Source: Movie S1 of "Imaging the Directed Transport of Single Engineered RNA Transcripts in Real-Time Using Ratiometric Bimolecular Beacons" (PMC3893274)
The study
The authors deliver a synthetic oligonucleotide probe (RBMB) into living human fibrosarcoma cells (HT1080) and test whether individual RNA molecules can be filmed and their motion analysed. The cells stably express GFP RNA carrying 96 tandem repeats of the probe's target site in the 3′-untranslated region. The probe's reporter dye (CF640R) is quenched until the probe binds its target; up to 96 probes can bind one RNA, so a discrete bright spot represents one transcript.

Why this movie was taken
It is a representative example of the raw recordings, with no drug or other treatment. Probes were introduced by microporation; cells were typically imaged 1 to 2 h after seeding, at 37°C. Single greyscale panel, CF640R channel, wide-field fluorescence, 100× oil objective, one focal plane, continuous illumination. 150 frames at about 3.6 per second; printed clock 0.00 to 41.72 s. Scale bar 10 µm. A white arrow marks one transcript chosen by the authors. The paper does not identify the dark round areas.

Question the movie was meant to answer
Can individual transcripts be followed in living cells, and how, if at all, do they move, including the one marked by the arrow?

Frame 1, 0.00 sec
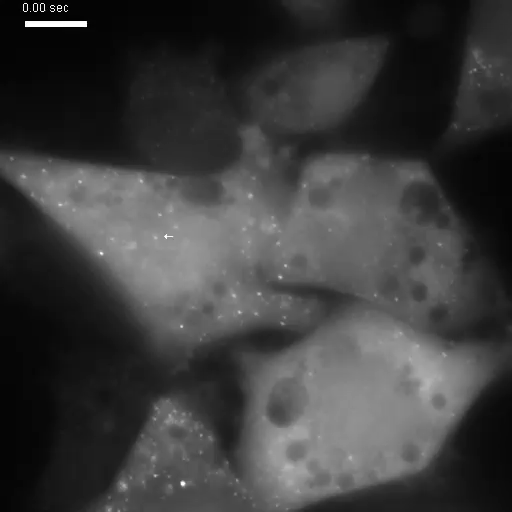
These HT1080 cells transcribe GFP mRNA carrying 96 target sites in its 3′-untranslated region. Each probe lights up on binding, so a transcript loaded with many probes should stand out as a diffraction-limited spot against the probes dispersed around it. After export from the nucleus, an mRNA generally diffuses through a crowded cytoplasm, may be held by cytoskeleton or membranes, and is sometimes carried by motors along microtubules. The recording tests which of these behaviours individual transcripts show.

At time zero, the large tapering cell holds dozens of separate spots spread from its pointed extension to its opposite side, sparse enough to follow singly. The arrowed transcript lies in this cell's interior, beside a smoother, spot-poor region that is probably the nucleus. The cell at the bottom left is more densely spotted, whereas the rounded cell in the close-up has a strong diffuse signal but few spots. Cells therefore differ in probe uptake, transcript number or both; the diffuse signal probably combines incompletely quenched probe with out-of-focus light. The round dark areas exclude probe and may be vacuoles, though their identity is unproven. Unusually bright spots could be RNA clusters or trapped probe. One frame cannot reveal motion.

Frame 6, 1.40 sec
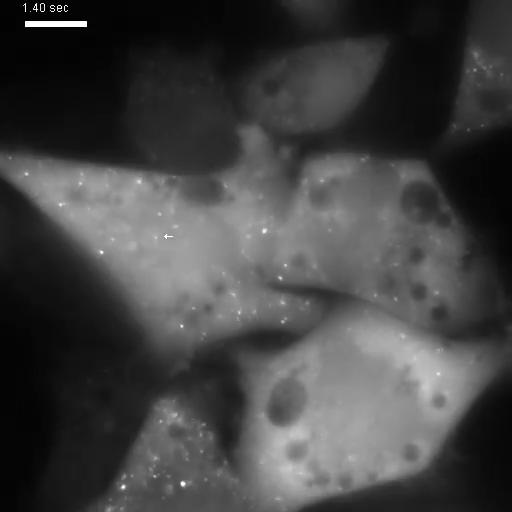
The transcripts already differ in mobility within 1.4 s, while cell outlines and the round dark areas stay in place, so the movement belongs to the RNAs and not to the cells or stage. The arrowed transcript shifts by no more than roughly 0.2 µm. Several others in the same cell, including one at its edge, are similarly still. In other work, freely diffusing mRNAs often cover most of a micrometre or more in this time, so these are probably tethered to cytoskeleton or membrane, or confined by crowded cytoplasm.

Other spots do change: one near the tapering tip moves about half a micrometre, and some in the cell interior are no longer visible. Near the boundary with the neighbouring cell, a hazy cluster gives way to one sharp, bright spot. With a single focal plane, such losses and gains most likely reflect RNAs crossing focus rather than decay or new synthesis. No sustained directed run is evident yet, so motor transport remains untested.

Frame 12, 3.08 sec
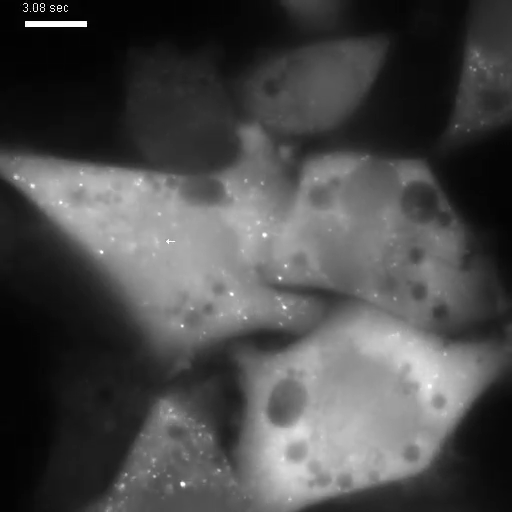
The arrowed transcript has probably gone from being held nearly in place to moving, so whatever restrained it looks temporary. The authors' arrow, which marks its position, stays almost still until about 2.5 s, then shifts by nearly 1 µm in about half a second. That pace would suit a motor carrying the RNA along a microtubule, but release into free diffusion could also produce it. Only two or three frames cover the shift, and the spot is faint, so direction and persistence still need testing.

Neighbouring transcripts do not move with it: bright spots at the cell's lower edge, and the brightest one in the densely spotted cell, stay put, which rules out cell or stage drift. In the rounded cell, a bright spot disappears by about 2 s and another appears nearby about 1 s later. This could be one RNA leaving and re-entering focus, or two different RNAs.

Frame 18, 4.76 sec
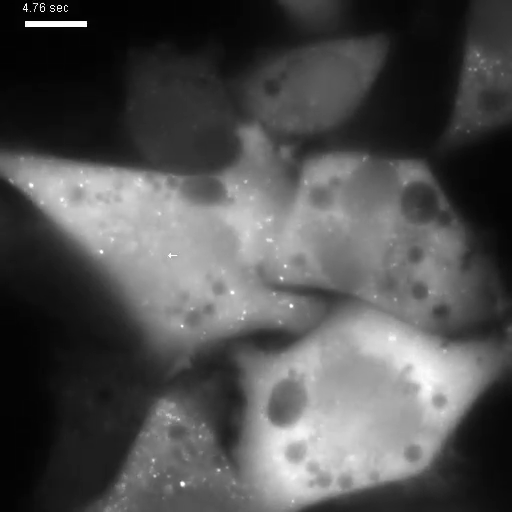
The arrowed transcript is now probably being carried by a motor. Over 1.7 s its marker advances about 2.3 µm, stepping the same way in every frame with little sideways deviation, at roughly 1.4 µm/s. Free diffusion could cover that distance, but seldom in so consistent a direction. Kinesin and dynein move cargo at about this speed in other cells, so release into free diffusion, left open earlier, now looks less likely. The RNA passes alongside the presumed nucleus, but without labelled microtubules, neither the track nor the motor can be identified. The spot itself remains faint, so this relies on the authors' marker.

Bright transcripts at the same cell's lower-left margin and near its lower round dark areas barely move, so transport is selective and not bulk cytoplasmic flow. Near the junction with the rounded cell, one RNA creeps about 1 µm, more slowly, as its neighbours fade. The rounded cell's bright spot fades while others appear nearer its upper border, probably different RNAs crossing focus.

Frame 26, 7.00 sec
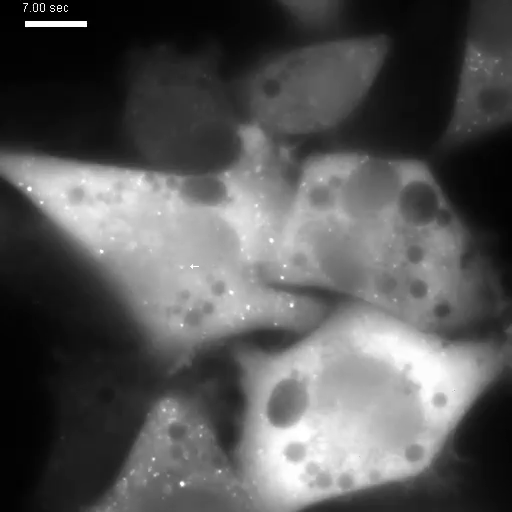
Motor transport of the arrowed transcript looks stronger still, because the run has not paused or reversed. The RNA advances another 4 µm in 2.2 s, about 1.8 µm/s, and its course bends by roughly 70° as it rounds the lower border of the presumed nucleus. A curved path would suit a bent microtubule, or a switch between crossing ones. From about 5.9 s the RNA itself shows as a distinct spot ahead of the arrow, so the claim no longer rests on the marker alone. Its net displacement since about 2.5 s is 6.4 µm, more than twice what free diffusion typically gives at the faster β-actin mRNA rate measured in fibroblasts [PMC4764586].

Transcripts at the lower-left margin and near the lower dark areas remain held in place. In the rounded cell, the small cluster near its upper border fades by about 6 s, probably by leaving focus. The haze has brightened in several cells, in the tapering cell by about 60% in cytoplasm but only a quarter over the presumed nucleus. Uniform display rescaling would not do this. Individual transcripts do not brighten to match, so it does not show more probe on them; free cytoplasmic probe losing its quenching under illumination is one guess, a focus change another.

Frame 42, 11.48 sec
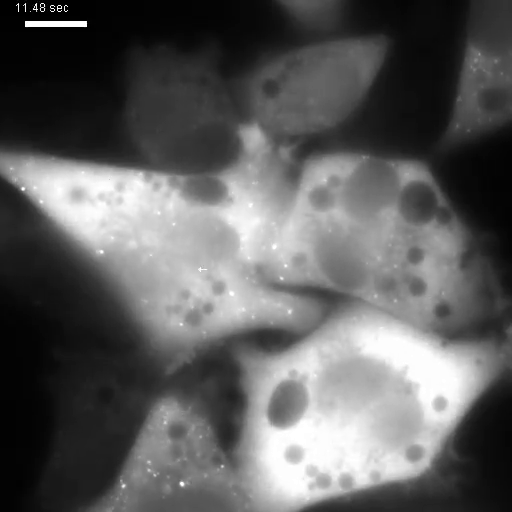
The arrowed transcript ends its fast run and stops, most likely because its motor paused or detached. The run lasts only until about 7.8 s, covering a further 1.3 µm at roughly 1.6 µm/s. The RNA is then visible nearly in place for about half a second, which supports a real halt rather than slow drift. Its spot fades into the haze between about 8.4 and 9.5 s, probably by leaving focus. The authors' marker stays exactly still from 8.4 s onward, so after the spot fades it says nothing about whether the RNA is paused, diffusing nearby or moving unseen. Pausing between runs is known for other mRNAs carried in mammalian cells [PMC12700784].

Other transcripts show intermediate mobility: spots near the tapering tip and in the lower arm end about 1 µm from their earlier positions, if they are the same RNAs. Those at the lower-left margin and beside the lower dark areas remain held, as does the brightest spot in the densely spotted cell, so the cells themselves are not drifting. Haze still brightens while several spots fade, more in cytoplasm than over the presumed nuclei. That opposite trend fits bleaching of bound probe and a separate change in the diffuse pool, and is not evidence of new binding to the RNAs.

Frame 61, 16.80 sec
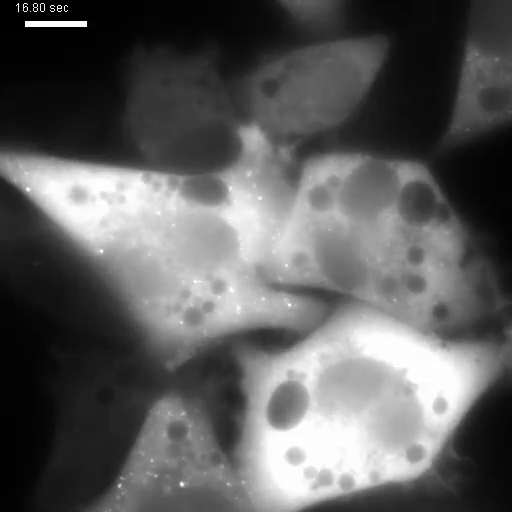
The arrowed transcript is mobile again and reverses twice, so its path is not a single one-way delivery. After about 11.8 s it runs back the way it came: the marker covers about 5 µm by 13.4 s, near 3 µm/s. The RNA is faintly visible for the first second, within about 0.5 µm of its outbound path. Retracing a path so closely would suit opposing motors, such as kinesin and dynein, alternating on one microtubule. The RNA then slows for about a second. From about 14.3 s it heads outward again and covers about 5 µm by 16.8 s, near 2 µm/s, but on a diverging course that brings it close to the lower dark areas. That leg probably uses a different track. It ends only about 2 µm from where it had stopped at 11.5 s, so net displacement hides two long runs. Diffusion cannot be excluded for the slow phase, where the spot is not resolved; elsewhere it is faint but follows the marker. Backward excursions also occur in directed MAP1B mRNA transport in U2OS cells [PMC12700784].

The lower-left margin transcript, one beside the lower dark areas and the brightest spot in the densely spotted cell still barely move, so cytoplasmic flow or cell drift cannot explain these excursions.

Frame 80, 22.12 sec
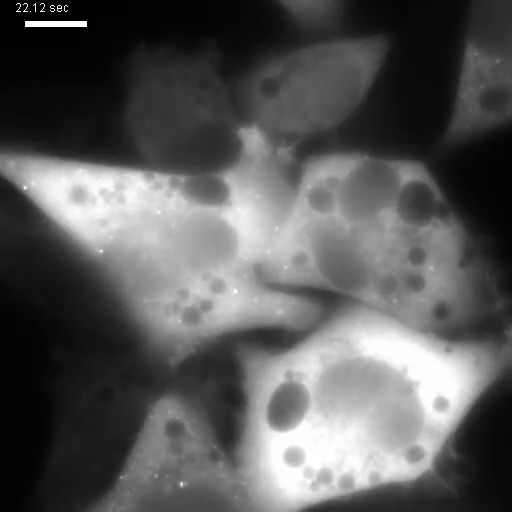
The arrowed transcript continues its outward run for about another 1.4 µm, to 17.6 s, and then can no longer be followed. The authors' marker is gone from 17.9 s and no spot at its last position, near the lower dark areas, can be assigned to it. Leaving the focal plane, bleaching or an early end to the track would each explain that, so opposing motors remain an inference.

Other transcripts still show distinct mobility. In the lower arm, spots rearrange and several disappear, but one bright RNA at the arm's base stays nearly fixed, as it has since about 2 s, probably held by a tether or local crowding. The RNA at the lower-left margin also remains in place.

Fewer spots are visible in the tapering, densely spotted and far-right cells, and the persistent spot in the densely spotted cell looks dimmer. Bleaching under continuous illumination or slight defocus probably explains this better than RNA decay within 5 s. Some round dark areas shift by about 0.3–0.4 µm, including those nearest the arm from about 20 s, so displacements that small should not be read as RNA transport.

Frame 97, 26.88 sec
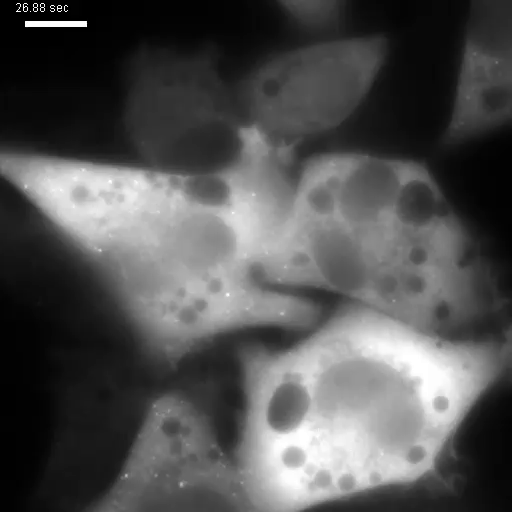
The tapering cell's body is being drawn away from its lower arm while the arm's far end stays within about 0.5 µm of its place, so the arm is probably still anchored and coming under tension. The lower round dark areas shift 0.6–0.8 µm away from the arm. The bright RNA at the arm's base, fixed until now, moves about 1.2 µm the same way in 4.8 s (roughly 0.3 µm/s), far below the arrowed RNA's fast runs. Local cytoplasmic movement therefore probably supplies most of its displacement, with confined diffusion or slow travel on a moving support as possible additions.

A second, fainter RNA in the arm shifts about 1 µm the same way from about 24 s and is still just visible at 26.9 s. In contrast, the lower-left margin RNA and the brightest spot in the densely spotted cell stay put. In the latter cell, the nearest large dark area moves about 0.4 µm while the spot does not, suggesting attachment to something more stable. Gradual dimming of the haze fits bleaching.

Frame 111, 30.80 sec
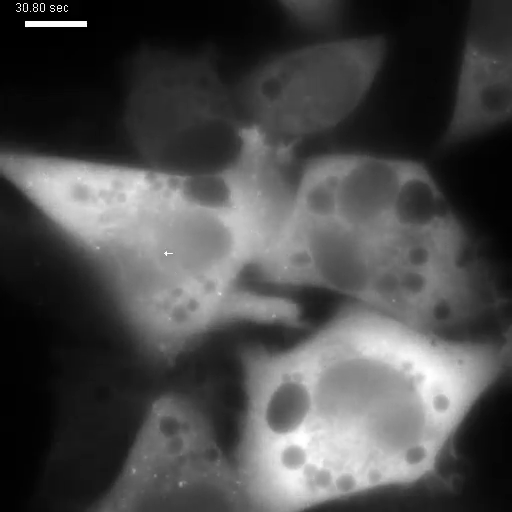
The tapering cell's lower arm abruptly loses its hold at the far end, and the recoil carries RNAs passively. The tip stays in place until about 30.0 s, then springs back roughly 2.7 µm by 30.8 s, near 3 µm/s. A sudden release after several seconds of stretching is what adhesion failure under actomyosin tension would produce, though neither adhesions nor myosin are labelled. The bright RNA at the arm's base shifts about 1.2 µm over the interval, matching the nearby dark areas (1.2–1.4 µm), so it is moving with its surroundings. Even the lower-left margin RNA shifts about 0.5 µm, while the brightest spot in the densely spotted cell stays put, so the stage is not drifting.

The authors' arrow returns by 28.6 s, about 3 µm from where it was lost, and covers about 4.8 µm in 2 s from 28.8 s, near 2.4 µm/s. It heads back past the presumed nucleus toward where the transcript began, roughly reversing the first outbound path. That greatly exceeds local cytoplasmic movement, favouring another motor-driven run. However, no spot is clearly resolved at the marker during this stretch, so the run rests on the authors' tracking. Whether this is the same RNA as before the gap is unproven.

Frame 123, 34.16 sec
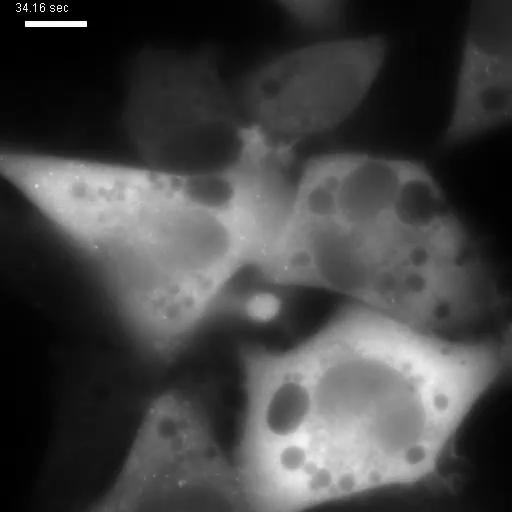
The tapering cell's lower arm continues to recoil and its end now rounds into a ball, as expected when attachment to the substrate is lost and cortical and membrane tension take over. The tip withdraws about 3 µm, about a third of it in the first 0.6 s, then slows. The link to the cell body dims, but a band brighter than the surrounding gap still joins them, so severing is not shown. The bright RNA at the arm's base is carried to the newly exposed cell margin, where it stays detectable but dims, faintest near 33.6–34 s, probably by defocus. An RNA in the outer arm is visible at the ball's rim until about 32 s, then is lost in its haze. The lower dark areas shift about 1.1–1.2 µm inward, consistent with the cell body deforming too.

The arrowed RNA advances about 3 µm further by 32.5 s, initially near 2 µm/s, then nearly stops before its marker disappears by 33.3 s. From about 31.9 s a faint spot is again visible ahead of the arrow, and it halts about 0.7 µm from where the arrowed transcript started at time zero. If it is the same RNA, runs in both directions have cancelled to almost no net transport. The stop suggests a motor pause or detachment; the lost track does not reveal which. The brightest spot in the densely spotted cell remains held.

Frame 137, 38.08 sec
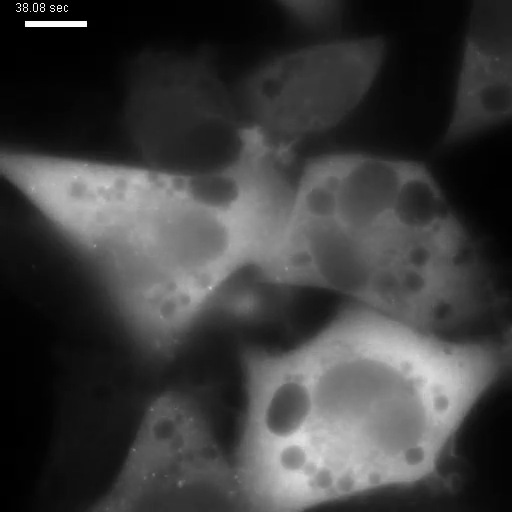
The tapering cell keeps drawing in its detached arm, most likely through a neck lying out of focus. The arm's ball travels about 3 µm toward the cell body at a fairly steady 0.7–0.8 µm/s, and a dim band still joins them, which weakens the idea that it had been severed. It also fades to haze, far faster than the neighbouring cells dim, so bleaching alone cannot explain this. Probably it lifts out of focus as it recoils, though its cytoplasm draining into the cell body or leaking out would look similar. The lower dark areas shift another 0.8–0.9 µm inward.

The bright RNA at the cell margin near the arm's base brightens again by about 36 s and stays nearly in place. Its position follows on from the arm-base RNA that dimmed there, so it is probably the same RNA returning to focus rather than a new arrival. The lower-left margin RNA creeps about 0.4 µm along the edge toward the tapering tip, and a dark area near that tip shifts similarly, so the body is probably being pulled toward its remaining attachment there. The brightest spot in the densely spotted cell remains held. The arrow has not returned, so no new fast run can be assessed.

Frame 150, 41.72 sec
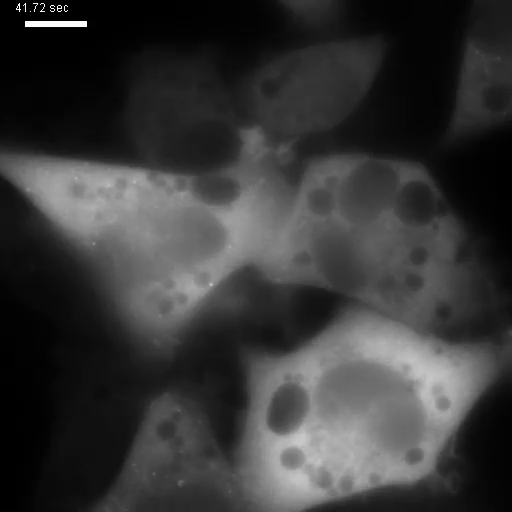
The tapering cell's arm has now nearly vanished from the focal plane, while recoil of the cell body is running down: the lower dark areas shift only about 0.4–0.6 µm. The ball's haze thins steadily and is almost gone at the end. That fits continued lifting out of focus or reabsorption into the cell body; leakage or rupture is not excluded.

The bright margin RNA near the arm's base remains visible and shifts about 0.5 µm, probably carried by the deforming margin. In the neighbouring cell, an RNA at the margin facing the vacated gap disappears at about 40.3 s. A spot had stayed within about 0.5 µm of that place since time zero, so this RNA was probably anchored throughout, and bleaching or defocus explains its loss better than release and travel. A spot is visible beside the presumed nucleus at the end, but nothing links it to the arrowed RNA, whose marker has not returned. The brightest spot in the densely spotted cell still stays put, so it could equally be trapped probe.

Overall, single RNAs can be followed, though focus interrupts tracks. Most of those that stay visible are restrained, while the arrowed RNA's fast runs, out and back, suggest intermittent motor transport.

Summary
HT1080 cells transcribe GFP mRNA with 96 target sites. Probes light up on binding, so a loaded transcript appears as a spot above the cytoplasmic haze. At 0 s, dozens of spots are resolvable in the tapering cell. Within seconds they separate into nearly held RNAs, such as those at its lower-left margin and at the base of its lower arm, and moving ones. The arrowed RNA barely moves until about 2.5 s, then runs near 1.4–1.8 µm/s to 7.8 s and stops. From about 11.8 to 13.4 s it runs back along its path, then out again from about 14.3 s on a diverging course, and is lost after 17.6 s. The arrow returns at 28.6 s and marks another run back, ending by 32.5 s within about 1 µm of where the transcript started. Motors probably drive these runs, with tethering, crowding or diffusion between them.

From about 20 s, cytoplasm near the tapering cell's lower arm shifts away from it while the arm's tip stays in place. The tip lets go at about 30 s, springs back near 3 µm/s, rounds up, and has almost vanished by 41.7 s, carrying some RNAs passively. Spots become fewer throughout, probably through bleaching and defocus rather than decay.

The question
The movie answers partly. It shows clearly that individual spots can be followed for seconds, and some for most of the recording: the lower-left margin RNA is recognisable from 0 to 41.72 s, and the arm-base RNA from about 2 s to the end apart from a dim phase near 33–35 s. Most spots trackable for long are restrained. Fast, persistent runs of the arrowed RNA (2.5–7.8, 11.8–13.4, 14.3–17.6 and 28.6–32.5 s) favour intermittent, bidirectional motor transport over diffusion alone. Directed MAP1B mRNAs in other cells average 1.3 µm/s and sometimes pause or back up [PMC12700784]. The weak points are the faint spot, which is unresolved for parts of these runs, and the gap from 17.6 to 28.6 s. No microtubules are labelled and no motor is inhibited, so the mechanism remains inferred. Brightness alone does not prove that each spot is one transcript.

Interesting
1. The tapering cell's body pulls away for about 10 s before the arm's tip releases abruptly. Adhesion failure under actomyosin tension is likely (moderate confidence), perhaps promoted by recent seeding or light damage (low confidence). Vary illumination and plating time, label paxillin, and inhibit myosin II.

2. As spots fade, haze rises until about 14 s and then declines. By 16.8 s it is up about 80% in the tapering cell's cytoplasm but only about a quarter over its presumed nucleus, so nuclear outlines emerge. Another recording from the study shows the same rise although its dark areas stay equally sharp, so a focus shift alone is unlikely. Illumination may bleach the quencher on free cytoplasmic probe before the reporter itself bleaches (low to moderate confidence). Vary light dose, image the unquenched reference dye, and use a probe without quencher.

3. The brightest spot in the densely spotted cell stays put while a neighbouring dark area moves. It may be an anchored RNA cluster, a granule or probe trapped in an endosome (low confidence in any one). Ratiometric imaging with the reference dye, GFP-RNA FISH, LAMP1 and DCP1a markers, and cells lacking the target would distinguish them.

